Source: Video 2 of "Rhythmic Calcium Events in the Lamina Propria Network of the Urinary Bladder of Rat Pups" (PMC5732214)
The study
The authors image calcium in cells at the junction between the urothelium (bladder lining) and the lamina propria beneath it, in sheets of bladder from Wistar rat pups aged 21 days or less. They also test a TRPV4 channel agonist and antagonist, the calcium-store pump inhibitor CPA, and ATP.

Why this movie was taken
Probably to show calcium activity across a field of cells at low magnification. The file has no descriptive caption, so whether a drug was present is not certain. Tissue was loaded with a calcium dye (Fluo-2 or Cal 520; brighter when calcium rises), kept at 35–37°C and filmed by confocal microscopy. Capillaries and small blood vessels also take up dye. Upper left: fluorescence in grey. Lower left: blank in the first and last frames, probably for detected calcium events. Right: coloured traces, probably the intensity of individual cells over time. Printed clock 0 to 120.76 s, about 0.24 s per frame; scale bar 50 µm.

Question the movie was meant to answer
Does calcium change in these cells over time, and how is any activity in different cells related in time and space?

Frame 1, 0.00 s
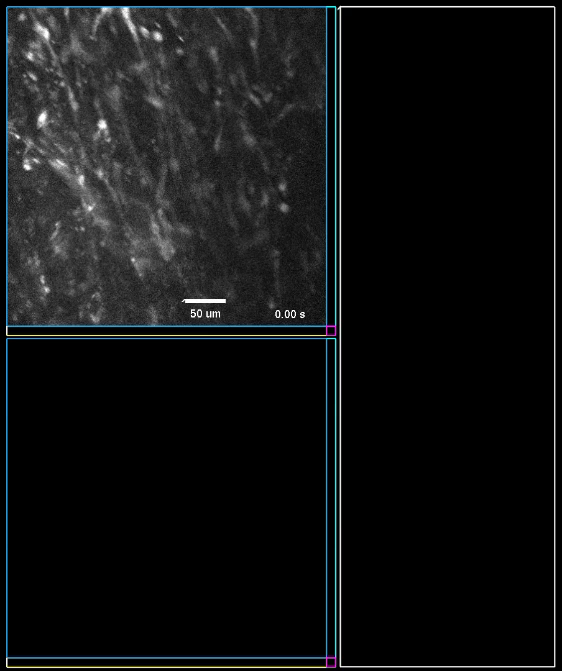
The bladder lining and the connective tissue beneath it form a sensing layer. In other work, stretched urothelium releases ATP, which acts on sensory nerve endings and on the interstitial, myofibroblast-like cells of the lamina propria. Purinergic receptors on those cells can trigger IP3-driven calcium release from the endoplasmic reticulum; SERCA pumps, which CPA blocks, refill that store, while TRPV4 channels admit calcium from outside. Neighbouring cells could share signals through gap junctions or released ATP, so the experiment asks whether they fire alone, in clusters or as travelling waves.

Here the tissue contains many slender, spindle-shaped profiles, tens of micrometres long and running roughly parallel, as expected of interstitial cells lying along the matrix. Longer strands and bands among them may be capillaries or small vessels, which also take up dye, so shape alone does not settle identity.

Calcium dye fluorescence is uneven: a few compact, rounded bodies are bright, while most cells are dim. That could reflect higher calcium, but also heavier dye loading, cell thickness, focal depth or damaged cells. One frame cannot separate these, and no events or traces are yet displayed, so this is a starting reference, not proof of quiescence.

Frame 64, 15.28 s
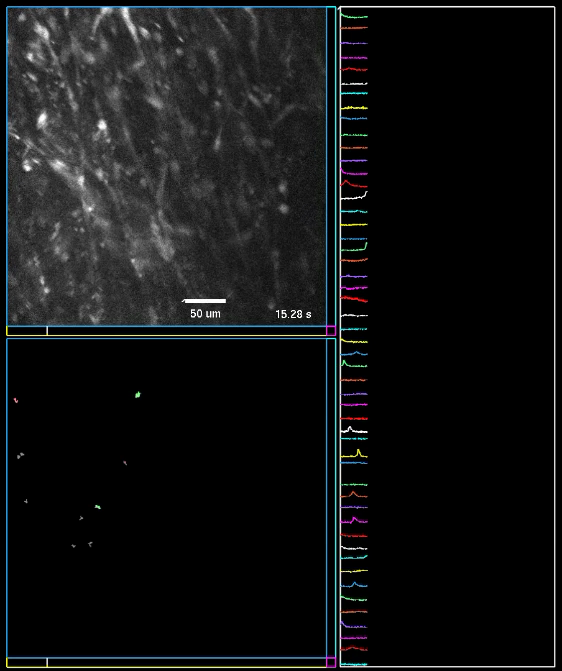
A minority of cells are firing brief calcium transients from a mostly steady background, each largely on its own schedule. Most traces stay flat, but several rise and fall once within a few seconds, with separate peaks near 2, 5 and 10 s and three smaller ones close together near 7 s. The detected events likewise shift between distant places, from one cell among the bright bodies at 2.4 s to another in the dimmer tissue on the opposite side at 10.2 s, with no advancing front.

Near 15 s, two neighbouring cells about 20 µm apart climb together, and small spots then appear across the half of the tissue that holds most of the bright bodies. Shared input such as ATP could recruit several cells, though chance overlap could also produce this. The tissue has shifted by less than half a micrometre, so movement is an unlikely cause.

The short rise and recovery would suit store release followed by SERCA and plasma-membrane clearance, although TRPV4 entry is not excluded. The persistently bright bodies barely change, so their brightness probably reflects dye loading or sustained calcium rather than firing.

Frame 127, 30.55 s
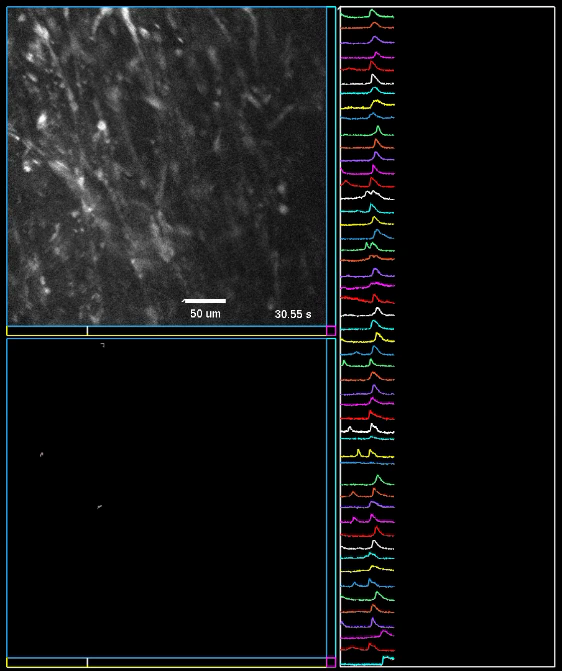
The sparse, independent firing gives way to one calcium wave that recruits nearly every sampled cell, 43 of the 47 sites I could follow. It enters along the edge of the bright-body side near 16.5 s, lights a long oblique band near the middle by about 18 s, reaches the far, dimmer side at 20–22 s, and has almost gone by 22.8 s. That is about 65 µm/s over roughly 350 µm. The ordered front makes chance overlap an unlikely explanation.

The tissue is pulled 1–3 µm toward the side the wave came from, and this pull crosses the field with the calcium front before relaxing. The brightening remains when the movement is followed, so it is not caused by it. Contractile cells shortening as the wave passes could explain the pull, here or in muscle beneath.

Released ATP, gap junctions, or the moving stretch itself could relay such a wave; an arriving agonist is also possible. In guinea-pig bladder, lamina propria interstitial cells fire asynchronously by themselves but together when nerves are stimulated (PMC3541194), so nerve input is another candidate trigger. The band lies along the strands, so a vessel or aligned cells may have lit up together.

Most cells rise fast and decay over several seconds, consistent with calcium clearance, and some that fired earlier fire again. One trace stays flat. After the wave, the lowest trace, from a thin strand in the corner of the bright-body side, steps up near 24 s and is still raised.

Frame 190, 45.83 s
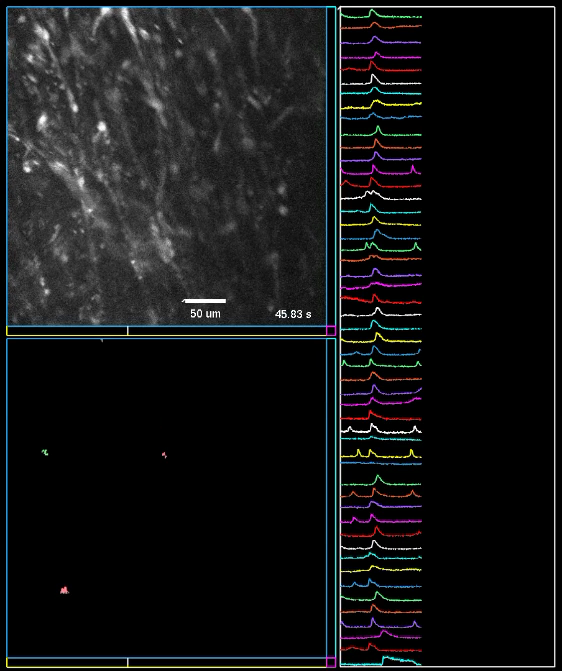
The tissue recovers from the wave, then returns to sparse firing in a minority of cells. Sampled traces are nearly all quiet from about 26 to 40 s. Between 40 and 44 s about seven cells produce brief transients, several about as tall as their wave responses, while most stay at baseline. Detected events are small and scattered, with no advancing front.

Most of the re-firing cells also had transients before the wave, which suggests an intrinsically more excitable subset, perhaps pacemaker-like, rather than random recruitment. The quiet interval could reflect store refilling by SERCA or recovery of IP3 receptors, though their intrinsic firing interval could also explain it. Their clustering within a few seconds may mean weak coupling, or shared resetting by the wave.

A few other cells are climbing slowly or just starting to rise at the end, so wider recruitment may follow. The corner strand behind the lowest trace returns gradually to baseline about 20 s after its step, so its rise is prolonged but reversible, and much slower than the transients of its neighbours.

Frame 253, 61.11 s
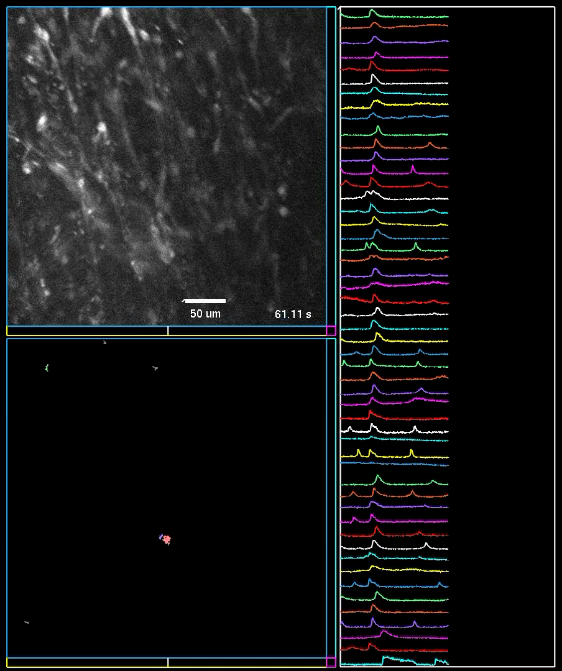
The tissue stays in its sparse mode: individual cells fire one after another without building into a second wave. Cells already rising at 45.8 s peak and recover. About eight more then produce mostly small, staggered transients between roughly 48 and 57 s, and detected events jump between distant single sites with no advancing front. The event near the centre at 61.1 s includes two touching patches, which may be one cell or two neighbours.

This suggests that local release usually stays below the level needed to recruit neighbours, perhaps because ATP or IP3 signals remain too weak or the cells differ in readiness. Several newly active cells had no clear transient before the wave, so the excitable subset is broader and less fixed than I proposed. Cells that fired at 40–44 s have not clearly fired again, arguing against fast pacemaking.

A few sampled sites change slowly, drifting over ten seconds or more; the tissue creeps by about a micrometre meanwhile, so these drifts need not be calcium. The corner strand steps up abruptly again near 54 s, about 30 s after its first step, at several points along its length. The tissue makes no jump then, so this is probably a real, repeated and sustained calcium rise.

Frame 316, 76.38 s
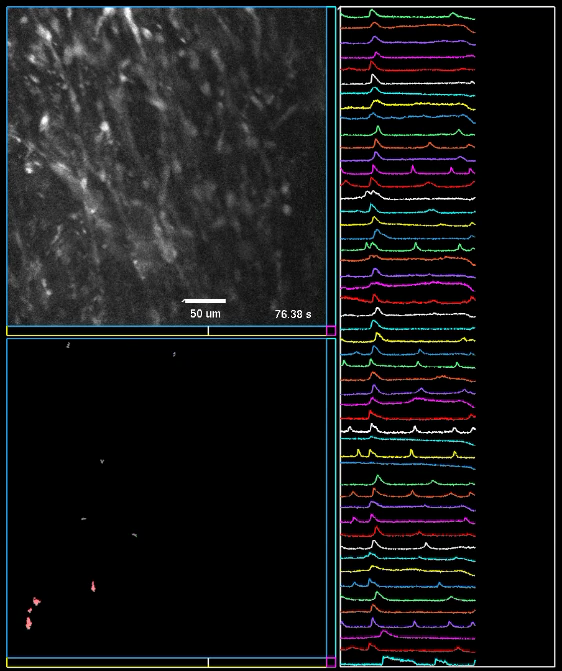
A second calcium wave crosses the tissue, in the opposite direction to the first. Before it, most cells that fired at 40–44 s fire again between about 62 and 68 s, roughly 22 s later and close to the gap separating their previous transient from the first wave. This supports the excitable subset I had begun to doubt: it argues for slow pacemaking, probably set by store refilling and IP3-receptor recovery, with the first wave possibly having reset their timing.

The wave starts at the far, dimmer side near 71 s, reaches the middle by 73–74 s and fades into the bright-body side by 75–76 s, again at about 65 µm/s. It is weaker: about half of the sampled sites respond, nearly all of them on its side of entry but only 4 of 19 on the side where it dies out. Five oscillators in the middle and far parts are recruited at 73–75 s, only 7–12 s after their own firing, so strong input overrides their rhythm.

The tissue is pulled 3–4 µm toward the wave's origin, with or just before the calcium rise. Many quiet traces sag together because of this slide; followed with the tissue, the sag mostly disappears while the transients remain. The bright-body side slides about 3 µm yet hardly brightens, so displacement alone neither creates the signals nor suffices to fire those cells. The reversed direction shows that waves do not all come from one origin.

The corner strand begins a third sustained rise at about 76 s.

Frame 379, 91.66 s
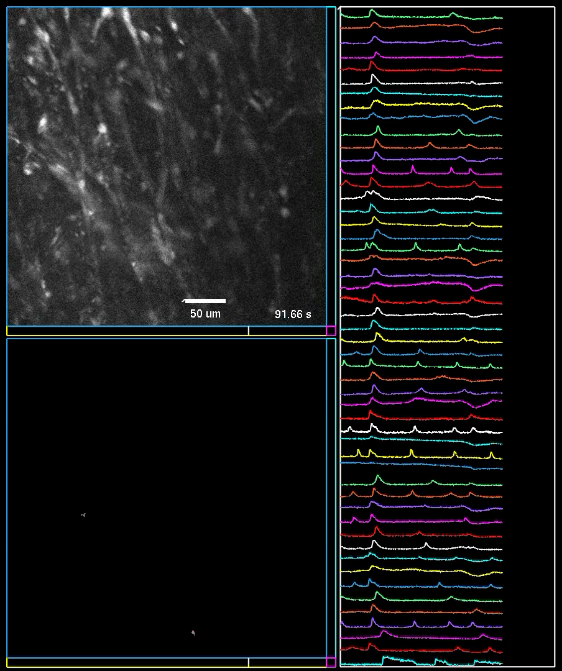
The second wave is over, and slow single-cell firing resumes. Most cells that rose with it return to baseline within seconds. Five others then fire close together at about 84.5–86 s, all in a strip along the edge of the bright-body side and spread over roughly 150 µm. Near silence follows among detected events from about 86 s.

This strip lies where the wave had already died out. At least three of its cells had last fired at 65–67 s and kept their own interval of roughly 18–21 s. The oscillators in the middle and far parts, which the wave did recruit, have not fired again, as expected if the wave reset their timing through store depletion or IP3-receptor inactivation. Each cell therefore probably carries its own clock, which a wave resets only where it arrives. The joint firing of the strip could mean local coupling or a shared phase left by the first wave, yet it launches no wave; the tissue beyond it, recruited about ten seconds earlier, may be less ready to relay one.

The traces that sagged together bottom out near 77 s and climb back over about ten seconds, as the tissue slides back toward its former position. Sharpness does not fall, so loss of focus is not needed to explain it.

The corner strand's third rise then declines over about 15 s. It persists when the movement is followed, so it is probably real, sustained calcium rather than displacement.

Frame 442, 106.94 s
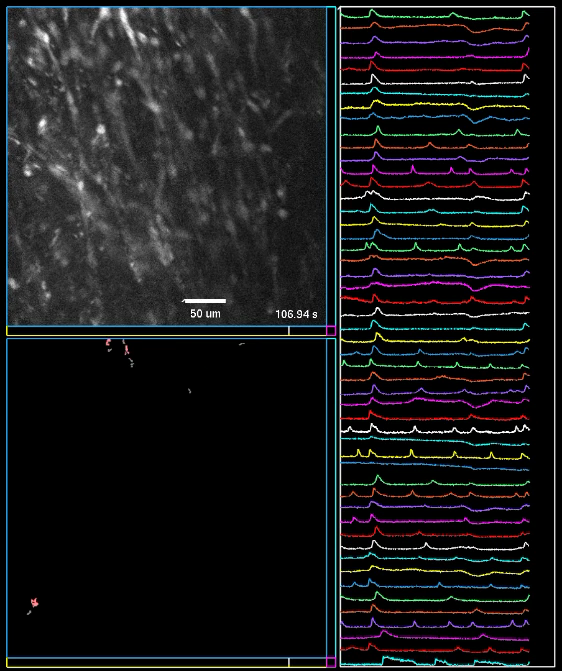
A third wave crosses the tissue, about 86 s after the first and 30 s after the second, travelling in the first wave's direction and opposite to the second. Cells along the edge of the bright-body side fire from 101.8 s, the oblique chain of aligned cells or vessel segments by 104.3 s, and the far side from about 105 to 106 s; few events remain at 106.9 s. Its speed, about 70 µm/s, resembles that of both earlier waves, suggesting the same relay working from either side. The tissue is again pulled 1–3 µm toward the wave's origin as the front passes, and the brightening remains when this is followed.

The edge cells that fired together at 84–86 s are among the first to fire, about 18 s later. They could have started this wave on their own rhythm, or been recruited from beyond the field; their earlier joint firing started none. Some far-side cells that peaked late in the first wave are only starting to rise.

The oscillators recruited by the second wave fired next at about 97–100 s, 21–26 s later, as expected if that wave reset their clocks. They fire again with this wave, only 5–9 s afterwards, with rises about as large as in the first wave once tissue creep is followed. Either their stores refill within seconds or each transient uses only part of them, so store depletion alone probably does not set the 20-second interval. Scattered firing beforehand may have helped ignite the wave, but this is unproven.

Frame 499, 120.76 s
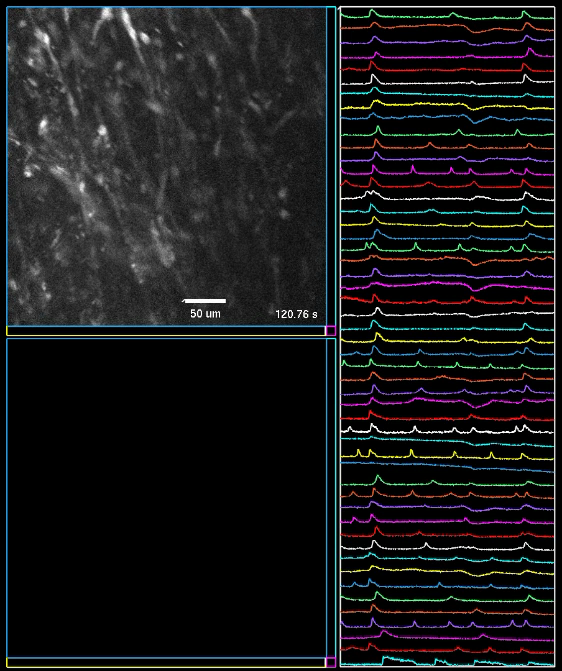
The third wave finishes recruiting cells on the far side, and the tissue then falls quiet. Several cells that were flat or just rising at 106.9 s peak at about 107–108 s and recover within seconds, so in all about 39 of 47 sampled sites take part. Many of these also peaked late in the first wave, as expected when two waves enter from the same side. A few earlier responders still stay flat or barely respond. One had fired on its own near 100 s, so it may have been refractory, although other recently fired cells did respond; other flat traces may come from tissue that has crept about 6 µm from its starting position.

The corner strand rises for a fourth time at about 106–108 s, more weakly. Three of its four rises follow within seconds of a wave's passage, while the one near 54 s stands alone, so waves may trigger it without being required.

From about 110 s nearly all sampled traces stay at baseline with only tiny scattered events, resembling the silence after the first wave and fitting store refilling and IP3-receptor recovery. The recording ends before the oscillators' next firing, due roughly 22 s after the wave, so resetting by this wave remains untested.

Overall, these cells combine individual slow rhythms with occasional propagating recruitment that can enter from either side; whether ATP, gap junctions, nerves or stretch carries it cannot be decided from this movie.

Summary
Spindle-shaped cells, probably interstitial cells of the lamina propria, combine individual calcium rhythms with occasional shared waves. Before 15 s, a few cells fire brief, scattered transients. Between about 16 and 22 s, a wave recruits nearly every sampled cell, crossing from the side rich in bright bodies to the dimmer side at about 65 µm/s. The cells then stay mostly quiet until 40–44 s, when an excitable subset fires, followed by other cells until about 57 s. Most of that subset fires again at 62–68 s. A second, weaker wave at 71–76 s runs the opposite way at a similar speed, recruits about half the sampled sites and dies out before the bright-body edge, where a strip of cells fires on its own at 84–86 s. A third wave, in the first direction, crosses at about 102–108 s, and near silence follows from 110 s. Each wave is accompanied by a 1–4 µm pull of the tissue toward the side it came from.

Rapid rises with recovery over seconds fit store release followed by SERCA and membrane clearance, although TRPV4 entry is not excluded. ATP, gap junctions, nerves or stretch could coordinate the cells; the movie does not separate them.

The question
Calcium clearly changes over time in these cells, and activity in different cells is related in two ways. Between waves, individual cells mostly fire asynchronously at scattered sites (frames to 15.28 s, and 45.83–61.11 s). During waves, many cells fire in a staggered sequence set by their position (30.55, 76.38, 106.94 and 120.76 s). Two waves run one way and the middle one the reverse. The calcium rises remain when tissue movement is followed, whereas the shared sag of many traces near 77 s comes mostly from that movement.

The movie therefore answers the question largely: timing and direction are clear. Cell identity, the trigger, what lies beyond the field and drug conditions are unknown.

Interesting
1. Some cells behave as slow oscillators that a wave resets only where it arrives. They fire roughly every 18–26 s. Five recruited by the second wave next fired 21–26 s later, while edge cells it missed kept their own interval. The third wave made the recruited cells fire again after only 5–9 s at about full size, so store depletion alone probably does not set the clock; IP3-receptor recovery or another excitability cycle might. Confidence is moderate, given few cycles. Longer recordings, with brief local ATP pulses at different phases and partial SERCA inhibition, would test it.

2. Waves can enter from either side at the same speed, each with a pull toward its origin. This argues against a single fixed source and suggests a relay able to run both ways, possibly coupled to contraction. Confidence is high for the reversal and the pull, low for the cause. Wider-field imaging with apyrase or P2 antagonists, gap-junction blockers, tetrodotoxin, and a myosin inhibitor to remove the pull would help.

3. One thin strand rises abruptly near 24, 54, 76 and 107 s, the first two or three times staying raised for many seconds, unlike neighbouring transients. Three rises follow a wave; movement does not explain them. It could be a vascular cell, a nerve or a cell with sustained calcium entry. Confidence is moderate that it is calcium, low on identity. Cell-type labels and calcium-free solution would distinguish these.

